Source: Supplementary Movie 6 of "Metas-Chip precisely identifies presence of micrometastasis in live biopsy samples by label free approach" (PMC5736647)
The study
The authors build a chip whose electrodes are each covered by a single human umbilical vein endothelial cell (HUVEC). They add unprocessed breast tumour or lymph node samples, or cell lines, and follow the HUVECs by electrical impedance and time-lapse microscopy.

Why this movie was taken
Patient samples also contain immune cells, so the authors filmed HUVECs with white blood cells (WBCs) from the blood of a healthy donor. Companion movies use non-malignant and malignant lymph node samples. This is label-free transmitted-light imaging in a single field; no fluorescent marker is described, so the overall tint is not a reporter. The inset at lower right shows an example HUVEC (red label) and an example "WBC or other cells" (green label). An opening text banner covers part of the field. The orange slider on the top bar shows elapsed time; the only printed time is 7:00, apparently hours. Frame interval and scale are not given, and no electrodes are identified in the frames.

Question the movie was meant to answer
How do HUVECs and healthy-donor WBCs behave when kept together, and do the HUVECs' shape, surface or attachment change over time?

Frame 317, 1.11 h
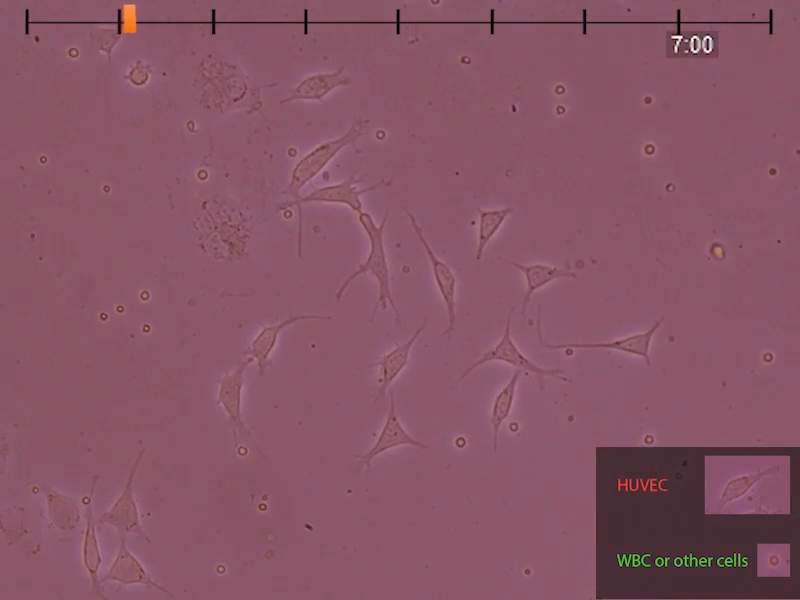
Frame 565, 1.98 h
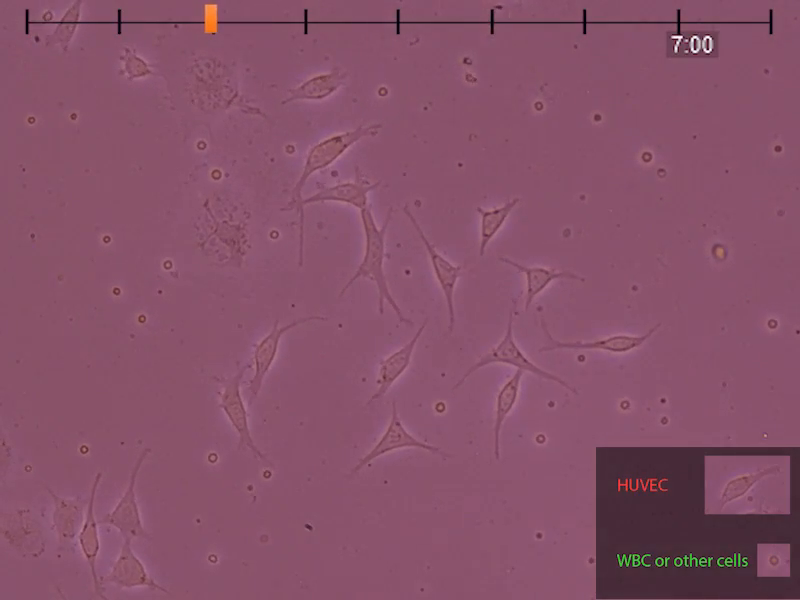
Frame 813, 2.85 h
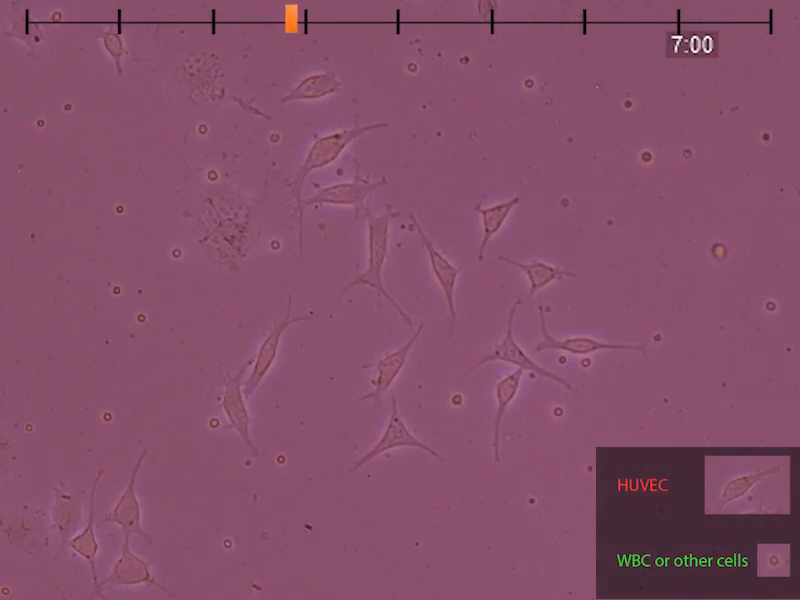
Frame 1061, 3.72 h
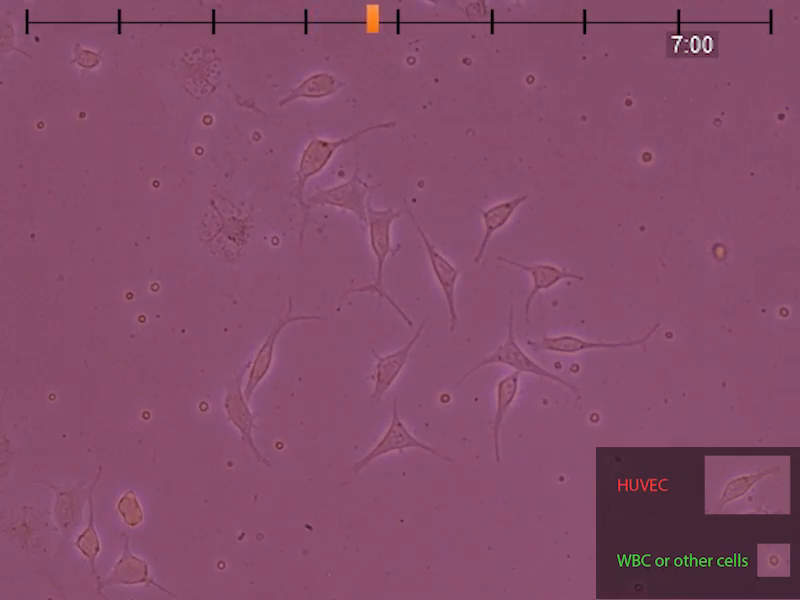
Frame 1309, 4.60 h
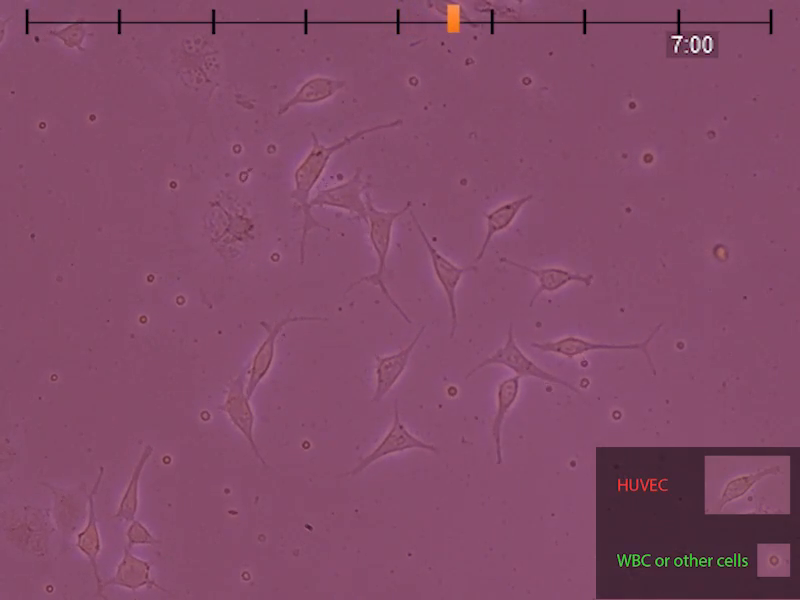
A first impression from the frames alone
White-cell shape changes recur around the two unhealthy-looking HUVECs. Notes and frames: most round white cells only wander, but several of the active ones are here. One keeps changing shape from about 0.4 h, a neighbour becomes a dumbbell at about 0.65 h, one elongates at 3-3.7 h, and a tailed cell sits beside the flat HUVEC at about 4.1-5.5 h. White cells also stay clustered in this corner late. Established: stressed or dying cells can release chemokines, nucleotides and other danger signals that activate leukocytes. Inference: the flat HUVECs may locally activate white cells that ignore healthy HUVECs. More cells settling here, or one long-lived active cell, could also explain it. A second active spot under the migrating HUVEC weakens exclusivity.

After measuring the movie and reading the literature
Two on-off crawling white cells, local activation unproven
The shape-changing white blood cells near two flat vessel-lining cells are real, but all the listed episodes come from two individual cells, six other white cells nearby stayed round, and two more changed shape far away, so local activation is not shown.

The first reader saw white cells changing shape around two flat granular HUVECs and suggested local activation by unhealthy cells. The decisive tests (more fields, identity and viability markers, signal blocking) cannot be done on this movie.

What is seen: the shape changes are real and evolve over many frames. Followed in strips, the dumbbells at f177-185 and f257-273, the elongation at f833-897 and the tailed cell from f1089 are one larger cell, A, switching on and off. The early shape-changer is a second cell, B, polarised f81-333 and then round for over five hours. Their neighbour C stays round by eye. A's link across f1089-1137 and the A/B separation during contact rest on eye and size.

Among 25 cells merged from 40 tracks, 2 of 8 within 110 px of the upper flat HUVECs changed shape, against 2 of 17 elsewhere (Fisher p=0.38). The outside two are D, under a healthy-looking migrating HUVEC, and E, at top right. Dropping dark bodies of doubtful identity gives 2/7 against 2/14 (p=0.41).

Several measurements lean the other way. Active cell-time was 12% near and 3.5% far (permutation p=0.078, before correcting for the chosen corner), and D's activity was scored generously. B was nearer a flat HUVEC when active (47 px) than round (64 or 55 px), while A showed little difference. An automatic elongation score was also higher near (143/963 against 215/3292), but it caught only 33 of 60 tailed samples and flagged round cells, so it decides nothing. With four active cells, a local effect could be missed.

My reading, inferred at about 75%, is intermittent motility of individual white cells, two of which settled in this corner. The cause is untested. Poor health of the flat HUVECs is unproven: neither blebbed nor detached, and the upper one extended processes late. The pattern could not be tested in the four other movies; non-round small cells appear in Movies 5, 8 and 9.

The paper prints this corner in Fig. 6i, and the peer-review FigureR 3b arrows the flat cell as a HUVEC; both serve only to show no retraction or blebbing. The nearest paper I opened, PMC7010256, reports spontaneous polarisation of some leukaemic B cells without endothelium. What would be new, a local effect of single flat HUVECs, is not shown. Real observation, ordinary explanation, low score.

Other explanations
1. Flat HUVECs locally activate white cells (about 12%, untested cause). For: excess active cell-time (12% v 3.5%), B closer when active, A staying 53-67 px from the lower flat HUVEC for about 2 h. Against: 2 of 8 nearby cells only, p=0.38; A moved away at about f1680 and stayed irregular. Passers-by at a third flat cell, lower left, looked round, but only one track (65 samples) came close, so this is weak.
2. Retention of already active cells by matrix or debris (about 8%): A lingers, but round cells also stay; untested.
3. Contact between white cells (about 4%): A elongated at f833 before touching B, and both were round during contact; does not fit, though A passed C at f1105-1121.
4. Artefact or overlap (about 1%): smooth change over many frames argues against it.
Any HUVEC, flat or not, may stimulate white cells (D was beside a healthy-looking one); not separable from 1 or from intrinsic motility here.

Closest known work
Nearest opened: PMC7010256 (matching passages; 10-38% range from its abstract). Same: some cultured leukocytes polarise spontaneously. Differs: leukaemic B cells, no endothelium.
Source PMC5736647 (passages opened): its Movie 9 already shows a WBC migrating among HUVECs.
Not opened, abstracts or snippets only: PMC3428288, PMC3619129 (T-cell uropods); PMC4081761 (find-me signals of dying cells); PMC10558774 (senescent secretome and leukocyte recruitment to hepatic endothelium).
Left as new: only a local effect of single flat HUVECs, which is not shown here.

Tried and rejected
Axis-ratio runs: 726, those displayed mostly HUVEC pieces and broken rings. Ring-template score: first run gave no statistics; repeat missed tails. Automatic elongation along tracks: 33/60 sensitivity on tailed A and many false positives on round cells; inconclusive, raw direction against my reading. Drift-corrected displacement did not separate A or B from round cells. A tumbling rigid particle rejected as a leukocyte event.

